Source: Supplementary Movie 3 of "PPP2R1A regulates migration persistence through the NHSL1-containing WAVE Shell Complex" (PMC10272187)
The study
The authors look for proteins that associate with the WAVE complex, which drives branched actin formation in lamellipodia, and test whether they affect how migrating cells hold their direction. One candidate is PPP2R1A, a scaffold subunit of the PP2A phosphatase.

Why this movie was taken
It is the gain-of-function test in a 2D random migration assay. MCF10A cells (human mammary epithelial, immortalized, not transformed) are filmed as sparse single cells on fibronectin-coated dishes with a 10x objective. Left panel: control cells stably expressing FLAG-GFP. Right panel: cells stably expressing FLAG-GFP PPP2R1A, with total PPP2R1A about two-fold above normal. The images are greyscale and show the cells themselves; GFP fluorescence is not displayed. Red lines are the tracks of individual cells followed by manual tracking; not every cell in view is tracked. The clock is in h:min, from 00:00 to 09:55 h over 120 frames, about 5 min apart. Scale bar 40 µm.

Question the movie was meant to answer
Does expressing extra PPP2R1A change how single MCF10A cells migrate, in particular the shape of their paths, compared with control cells?

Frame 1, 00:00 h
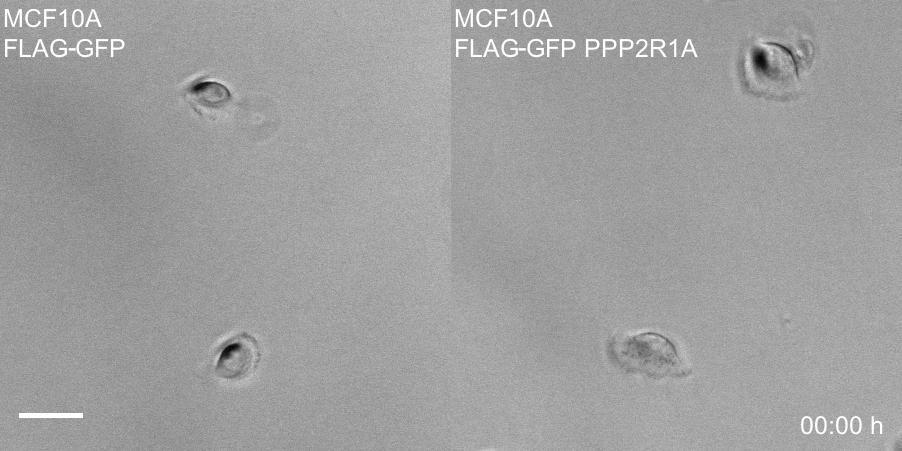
Single MCF10A epithelial cells, without neighbours to guide them, crawl over fibronectin by pushing out a lamellipodium. At its edge Rac activates the WAVE complex, which switches on Arp2/3 to build branched actin; integrins grip the matrix, and myosin contraction brings up the rear. In other work, branched actin feeds back to sustain Rac at the existing front, so a cell tends to continue the way it was going. When that memory fades, a new front forms elsewhere and the cell turns. PPP2R1A, the PP2A scaffold, associates with WAVE, so the experiment asks whether roughly doubling it alters this memory, and hence path shape, separately from speed.

All four cells are attached but differ in spreading. The control cells have compact, thick, refractile bodies; the lower one has only a narrow thin rim, while a faint patch beside the upper one could be a very thin lamella or material left on the dish. Of the PPP2R1A cells, the upper is ringed by a thin skirt, and the lower is flatter and elongated, about 50 µm long, with a broad margin at one end and a tapered tip at the other, probably front and rear. No tracks exist yet, so neither direction nor persistence can be judged, and starting shapes of two cells per condition say nothing about PPP2R1A.

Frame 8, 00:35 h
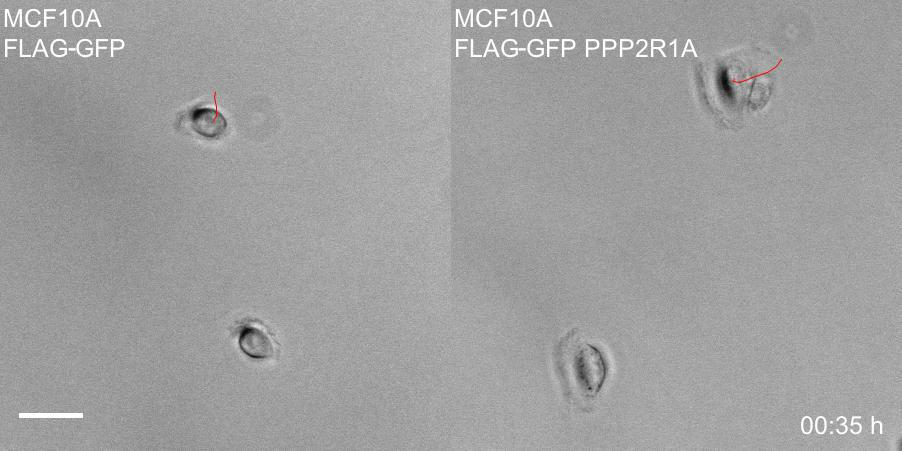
Both PPP2R1A cells now run a front-rear programme: one broad lamellipodium keeps assembling on the same side while the rear follows. The upper cell turns its all-round skirt into a single crescent, and its track covers about 35 µm on a gently curved path, a small rounded body (a second cell or trailing piece) staying at its rear. The lower, untracked cell advances by a similar distance toward its broad margin, confirming the suspected front; it pulls in its tapered tail between 00:10 and 00:20, then widens its front into a crescent, probably as myosin contraction frees the rear adhesions.

The control cells shift only about 15–20 µm. The upper one stretches sideways, across its path, then becomes compact again, as if competing edges failed to win; the lower one's thin rim moves from one flank to another. The faint patch stayed put as the upper cell moved, so it was not lamella. Thirty-five minutes and four cells cannot yet separate persistence from speed.

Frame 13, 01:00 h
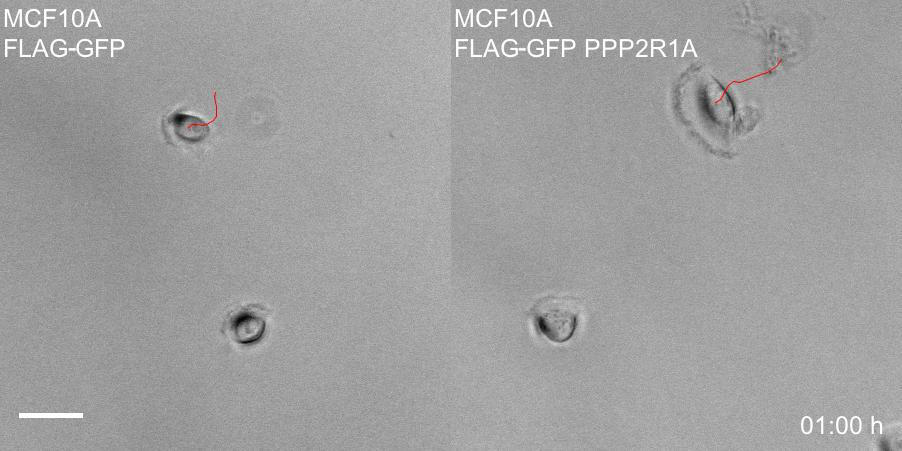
The fronts set up in the first half hour do not all last. The lower PPP2R1A cell keeps moving toward its side lamellipodium until 00:45, then that margin disappears as a new one forms at one end. The path turns about 90° and covers roughly 28 µm in the next 15 minutes while the body becomes compact and round: its direction changed, but its motility did not. Probably Rac–WAVE activity was lost along the old edge and took over at the end, where protrusion already reached; alternatively, the rounding means the cell is starting to withdraw from migration altogether. The upper PPP2R1A cell narrows its lamellipodium by 00:45, then rebuilds it as a roughly 60 µm crescent on an adjacent flank. It therefore bends its path rather than starting again, with the small body still attached behind.

The tracked control cell also turns about 90° and follows its thin rim for about 15 µm. The lower control drifts about 10 µm. Both conditions turn, so persistence remains unresolved.

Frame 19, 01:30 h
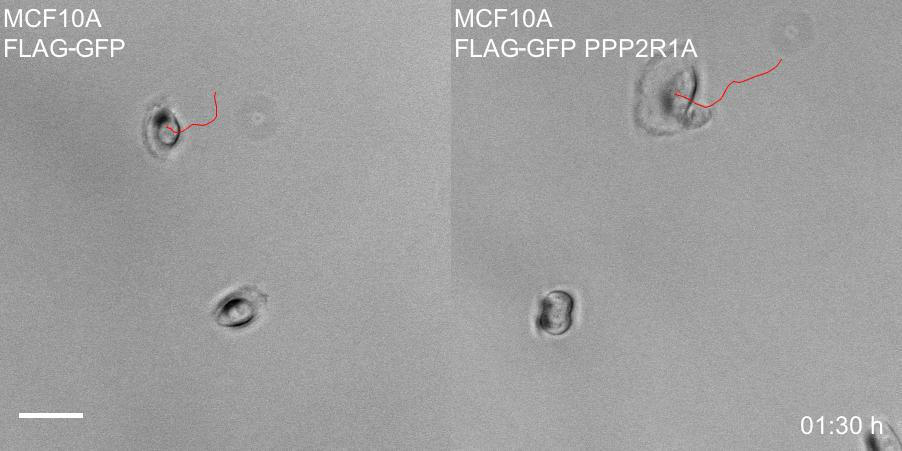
The lower PPP2R1A cell has left the migration programme to divide. It loses its lamellipodium by 01:05, stays an almost motionless sphere from 01:10, lengthens slightly at 01:25 and is pinched at its waist by 01:30, the start of cytokinesis. In other mitotic cells, Cdk1 and RhoA-driven cortical tension round the cell as most matrix adhesions disassemble, then RhoA focuses an actomyosin ring at the equator. Its compaction from 00:50 was thus probably already mitotic entry, and the turn it made then says little about front memory.

The upper PPP2R1A cell narrows its lamellipodium around 01:15–01:20, then rebuilds it on broadly the same side. It bends its path but advances about 25 µm, still towing the small body, so some polarity memory probably outlasts the dip in protrusion. The tracked control also keeps its front, widening it into a crescent and moving about 14 µm; the lower control elongates and drifts about 10 µm. Holding a front is thus not unique to PPP2R1A cells.

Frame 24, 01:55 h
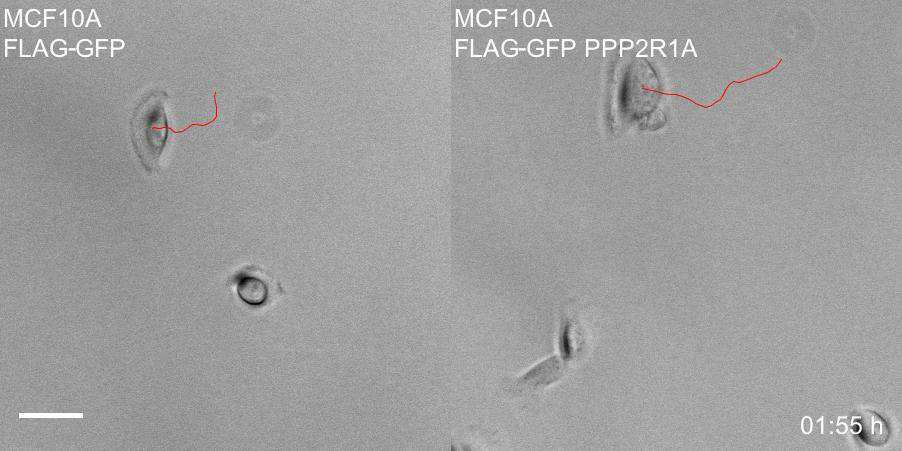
The divided PPP2R1A cell is returning to the migration programme as two daughters. The furrow leaves two round cells by 01:35. The lower daughter flattens from 01:40, while its sister stays round through 01:45 and spreads by 01:50. By 01:55 they have thin margins on opposite sides but still meet at a narrow point, probably the midbody bridge. In other dividing cells, falling Cdk1 activity lets adhesions reform and Rac–Arp2/3 protrusion resume at the poles, so daughters pull apart along the bridge. Their opposed directions probably reflect division geometry, not PPP2R1A.

The upper PPP2R1A cell keeps its front on one side even as the lamellipodium narrows and rewidens, advancing about 21 µm almost straight with the small body in tow. The tracked control also holds direction, its crescent widening to about 50 µm, but moves only 9 µm. So far this pair differs more clearly in speed than persistence. The lower control rounds while keeping a thin rim and shifts about 15 µm; mitotic entry is possible but unproven.

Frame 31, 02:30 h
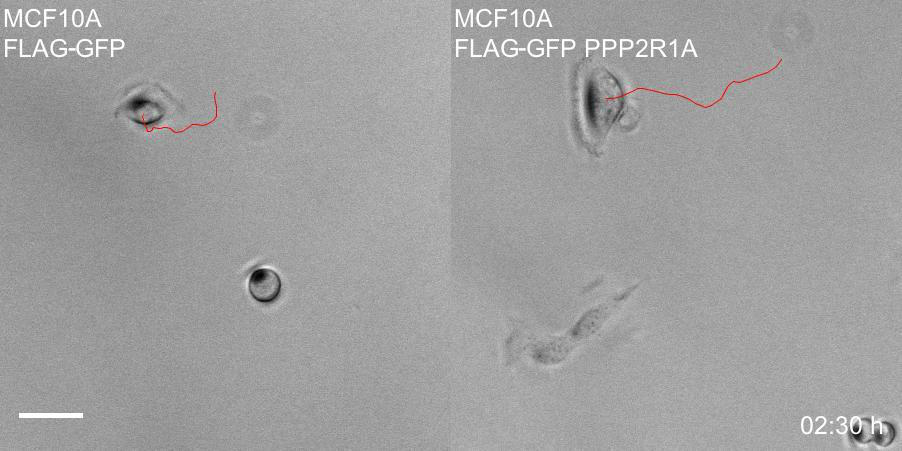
The tracked control cell now loses its polarity memory. Its crescent lamellipodium lasts to 02:10 but has collapsed by 02:20, and protrusion then resumes on an adjacent flank, turning the path about 90° for only about 10 µm net. Probably Rac–WAVE activity faded along the old edge and took hold beside it. The upper PPP2R1A cell also narrows its front, around 02:05, but rebuilds a broad crescent on nearly the same side by 02:20 and advances about 23 µm with only a slight bend. This is the first clear contrast in persistence between the tracked pair, though still one cell each.

The PPP2R1A daughters stretch apart yet remain joined or touching at 02:30. The lower one meets a cell entering the field by about 02:05–02:10, then shortens and protrudes sideways, possibly contact inhibition of locomotion. The lower control becomes a rimless, stationary sphere, strengthening the case for mitosis, while another PPP2R1A cell splits in two at 02:30.

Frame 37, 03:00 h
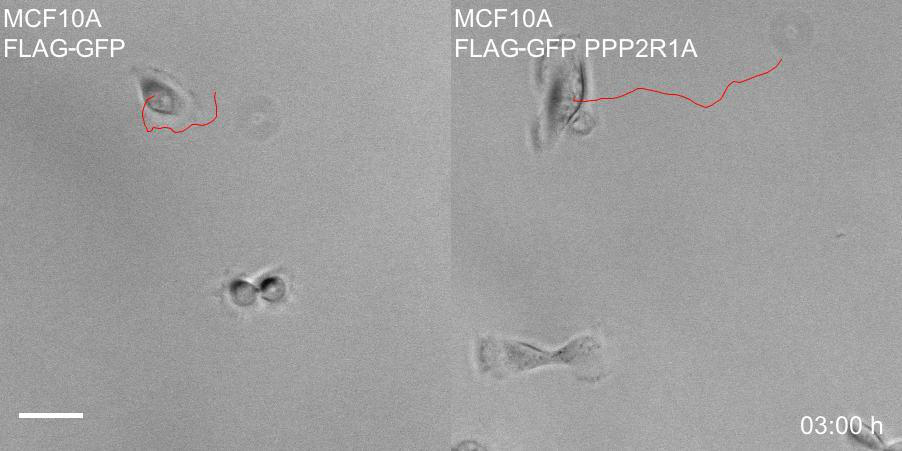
The tracked control cell keeps losing its polarity memory. Its thin lamella now lies on the flank facing its earlier path, and the track has curved through a U-turn, gaining only about 13 µm net. Rac–WAVE activity has probably crept around the cell rather than staying at one edge. The tracked PPP2R1A cell advances about 20 µm almost straight. From about 02:45 its crescent thins in the middle, leaving a lobe at each end, yet neither lobe has steered the cell so far. The persistence contrast grows, still from one cell each.

The lower control cell splits between 02:35 and 02:40, confirming mitosis. Its daughters put out small margins but remain mostly round at 03:00. The older PPP2R1A daughters draw together by 02:40, swing their shared axis and stretch apart again, with broad margins at opposite ends. Their narrow junction has outlasted cytokinesis by almost 90 minutes, so a midbody bridge or cadherin contact probably tethers them, making their movement a poor measure of single-cell persistence.

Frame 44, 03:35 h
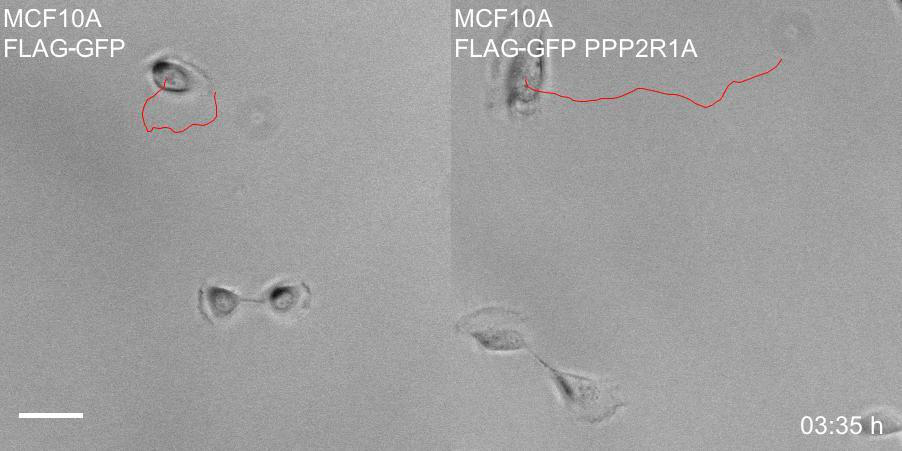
The tracked PPP2R1A cell keeps its polarity memory through another loss of protrusion. Its lower lobe shrinks around 03:05–03:10 and the cell becomes compact, then the lobe regrows by 03:20 and the cell resumes almost the same course, gaining about 30 µm. At 03:35 the lobe has shortened again and the track kinks toward the opposite one, perhaps the start of a turn, though one step could be a wobble of the cell body. The tracked control keeps a margin on its inner flank and moves about 15 µm, curling back toward its starting point in a partial loop.

Both pairs of daughters pull apart behind opposed lamellipodia. The control sisters separate between 03:10 and 03:20, drawing out a thin strand. The PPP2R1A junction also thins to a strand, two hours after furrowing, favouring a persistent midbody bridge over broad cadherin contact. Such tethering is therefore not peculiar to PPP2R1A cells, and neither pair is yet migrating as free single cells.

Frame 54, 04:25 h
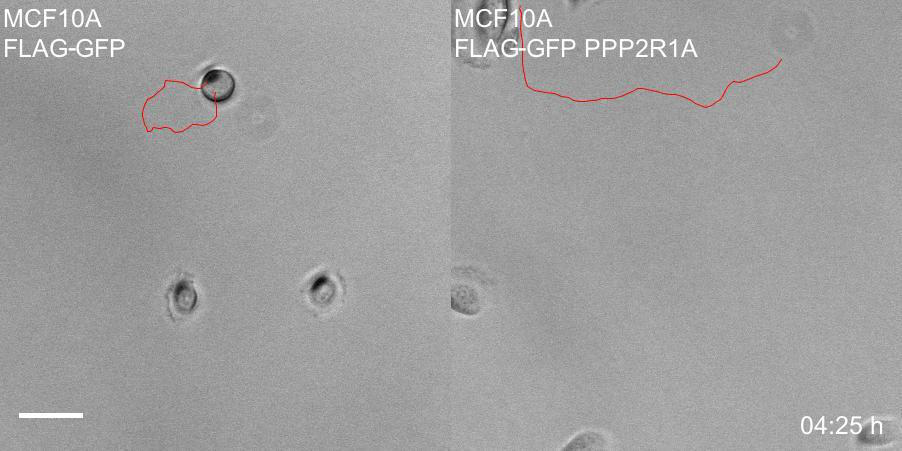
The tracked PPP2R1A cell completes the turn I suspected: it swings about 90° toward its other lobe, then runs almost straight for about 45 µm until its track ends at the edge of the field at 04:10. Rac–WAVE activity probably consolidated in that lobe. The new heading does not last either. The cell stays partly in view, small body attached, and by 04:25 it is moving off along roughly its original course, a second turn of about 90° that the track leaves out. Doubling PPP2R1A thus does not prevent turning; sharp turns separate persistent runs.

The tracked control cell becomes compact at 03:40, stretches out again and moves about 18 µm by 04:00, then rounds into a rimless sphere by 04:10, having nearly closed its loop. This resembles the other control cell before it divided, so mitotic entry is likely but unproven; its earlier meandering began nearly two hours before rounding.

The PPP2R1A daughters lose their strand by 03:40 and move apart to the field's edges, where one begins to sweep its lamellipodium round its flank. The control sisters' strand thins and disappears by 04:20, as both tapered rears become compact, consistent with midbody-bridge release. Both pairs can now migrate independently.

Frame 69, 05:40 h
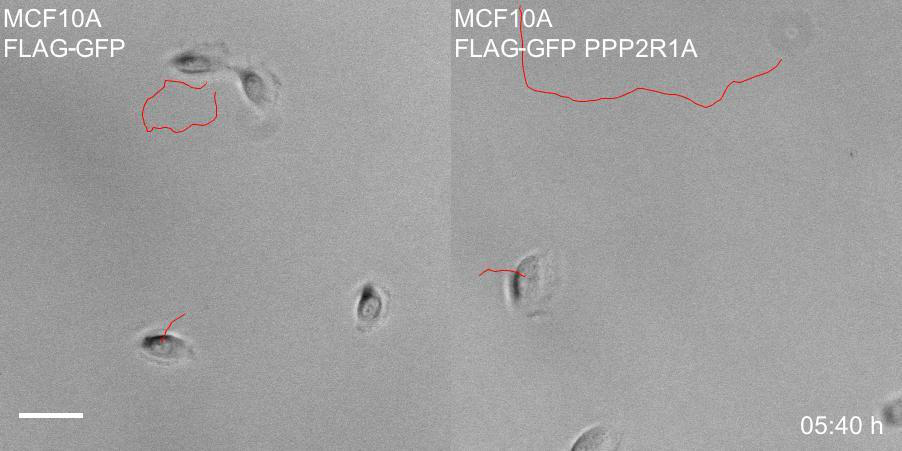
The tracked control cell rounded to divide: it furrows at 04:35 and is two spheres by 04:40, confirming the mitosis I suspected. The daughters resume protrusion by 05:00 and stretch apart behind opposed lamellipodia, but a thin strand, probably the midbody bridge, still links them at 05:40. Their mother's looped path preceded division, though a premitotic loss of polarity could have contributed to it.

New tracks give a fresh comparison. One PPP2R1A daughter, partly out at the field's edge, sweeps its broad lamellipodium round to the inward side and comes back by 04:45, a near U-turn made before its track begins at about 05:00. It then holds a crescent about 45 µm wide and advances about 28 µm nearly straight. The broad front probably reflects Rac–WAVE–Arp2/3 activity sustained along one edge, even while that edge moves. A freed control sister covers about 21 µm on a gently bent path; its untracked sibling steadily moves away. Over this short run, straightness is similar and speed not very different, so the earlier contrast is not reinforced. The other PPP2R1A daughter also comes back from the edge by 05:00 and turns outward again by 05:25, so extra PPP2R1A does not abolish reorientation.

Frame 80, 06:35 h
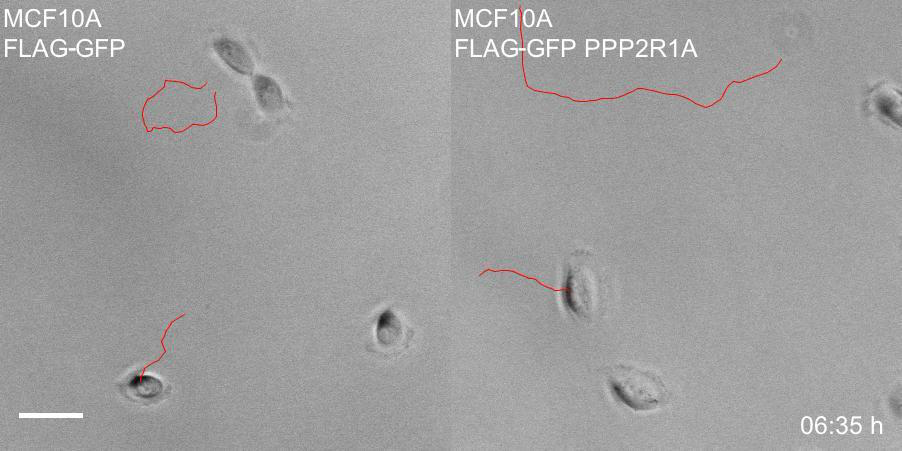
The tracked PPP2R1A cell again keeps its front through a dip in protrusion. Its crescent lamellipodium shrinks and the cell becomes compact at 05:50, but the broad edge is rebuilt on the same flank by 06:10, and it advances about 29 µm with only gentle bends. Residual Rac–WAVE signalling or a retained rear probably lets the old edge win again.

The tracked control sister covers about 28 µm, but it stretches across its path, rounds by 06:00, elongates on a different axis and takes two kinks, its thin rim never forming one dominant crescent. Net direction nevertheless holds, so these two cells differ in front stability more than in speed or overall straightness. The untracked sibling moves about 18 µm.

An untracked PPP2R1A cell first moves sideways along the field's edge, then swings inward after 06:15 without stopping, another turn despite extra PPP2R1A. The younger control daughters alternately stretch apart and draw together, still linked or touching two hours after furrowing, so they are not yet independent migrants.

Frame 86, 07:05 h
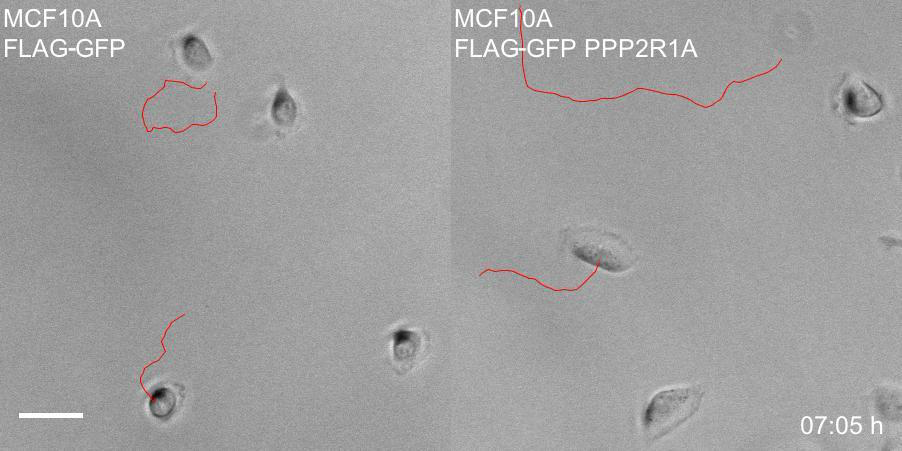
The tracked PPP2R1A cell now turns without losing its front. Its crescent lamellipodium stays open while the whole cell rotates, the broad edge swinging onto the neighbouring flank, so the path bends smoothly by about 50–60° over roughly 26 µm. Probably Rac–WAVE–Arp2/3 activity shifted along the existing edge, for example by one end of the crescent outgrowing the other. Extra PPP2R1A therefore permits steering, and this path is no longer nearly straight.

The tracked control also curves, by roughly 45°, but covers only about 16 µm. It stays compact and its narrow rim never widens into a dominant crescent; its untracked sibling drifts a similar distance. Here the pair differs in front breadth and speed, not in straightness. The lower untracked PPP2R1A cell repeatedly reshapes its margin yet advances about 24 µm.

The younger control daughters lose visible contact between 06:40 and 06:45 and move apart, suggesting their tether has finally released, about two hours after furrowing.

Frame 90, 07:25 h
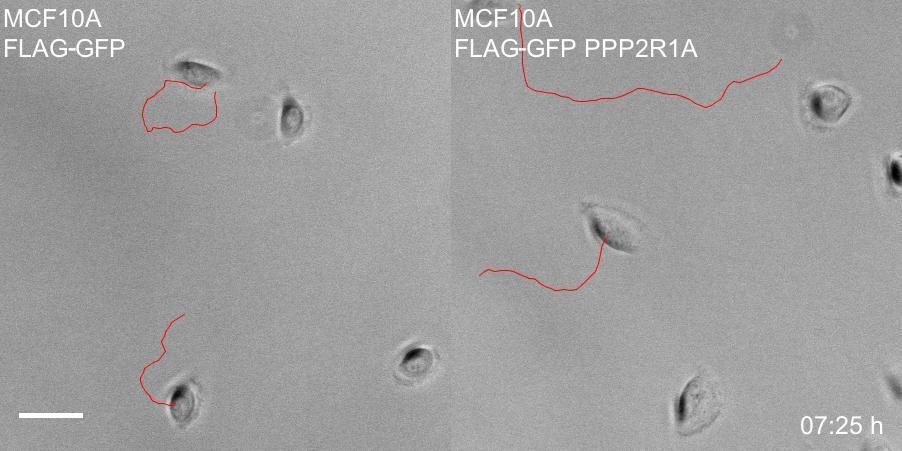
The PPP2R1A cells in full view now each travel with one margin leading. The tracked cell narrows its lamellipodium around 07:15 but keeps it on the same flank and widens it again, covering about 17 µm on an almost straight course after its bend; by 07:25 one end also juts out, a possible seed for another turn. The upper untracked cell moves about 20 µm inward behind a thin lamella, and the lower one broadens its margin into a crescent across its path. Sustained Rac–WAVE–Arp2/3 feedback along one edge would explain these runs.

The tracked control does not settle on a heading. It keeps curling the same way, by about another 50°, over some 13 µm with a narrower rim, so here the PPP2R1A cell is the straighter of the two. Other controls are also less settled: the untracked sibling repeatedly changes shape while drifting about 12 µm, and the upper younger daughter moves back toward its mother's path, then stretches across its direction of travel, perhaps with competing edges. Twenty minutes is too short to attribute this contrast to PPP2R1A.

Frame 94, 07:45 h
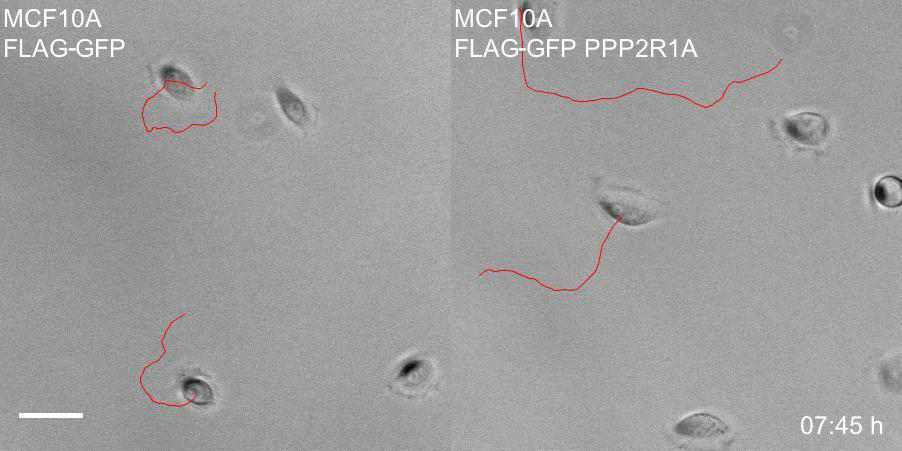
The tracked PPP2R1A cell steers gently while keeping one front. Its lamellipodium stays open on the leading flank, and the path bends by perhaps 20° over about 17 µm, away from the jutting end, so that protrusion did not seed the turn I suggested. Probably Rac–WAVE–Arp2/3 activity along the main edge outweighed it. The upper untracked PPP2R1A cell also keeps its front, advancing about 20 µm inward. The lower one swings its long axis and leading margin by nearly 90° between 07:35 and 07:40, again turning despite extra PPP2R1A.

At the field's edge, a PPP2R1A cell loses its thin margin and becomes a refractile sphere by 07:45, making mitotic entry likely but unproven.

The tracked control covers about 14 µm, nearly as fast as its PPP2R1A counterpart, but keeps curling the same way, by about 40°, and ends compact, with little visible rim. The upper younger daughter, stretched sideways before, realigns and moves about 15 µm; the other controls drift only about 7 µm.

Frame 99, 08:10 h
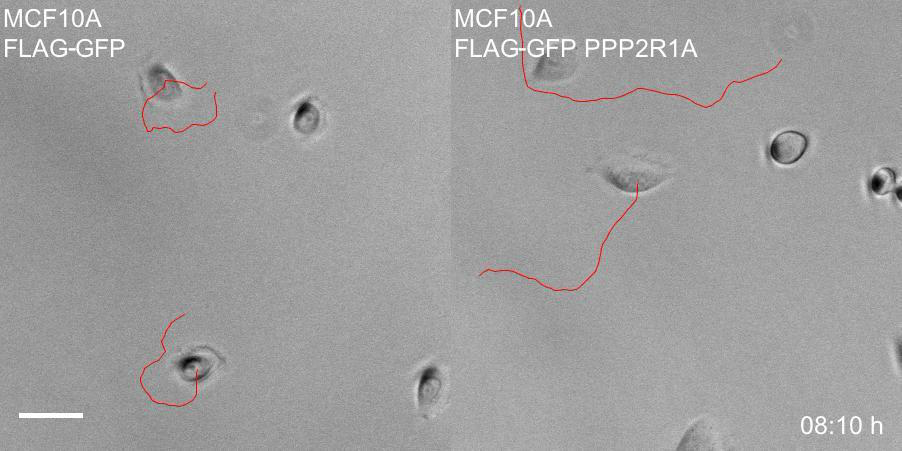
The PPP2R1A cell at the field's edge completes mitotic rounding and cleaves: it is still one sphere at 08:05 but two joined bodies at 08:10, confirming the division I suspected. The upper untracked PPP2R1A cell may be next, losing its lamellipodium from about 08:00 and becoming smooth and round by 08:10. Mitotic entry is likely, but a transient retraction remains possible.

The tracked PPP2R1A cell widens its front into a crescent spanning most of its leading flank and covers about 24 µm with a gentle bend, consistent with Rac–WAVE–Arp2/3 activity spread along one continuous edge. Another, untracked, crawls about 35 µm inward from the field's upper edge.

The tracked control turns about 90°, completing a U-shaped path back toward its origin. It gains only about 16 µm, and a thin lamella opens on its new leading side by 08:10. The other controls reshape and drift 10–15 µm. Here the tracked pair differs in both path curvature and speed, so persistence alone cannot be isolated.

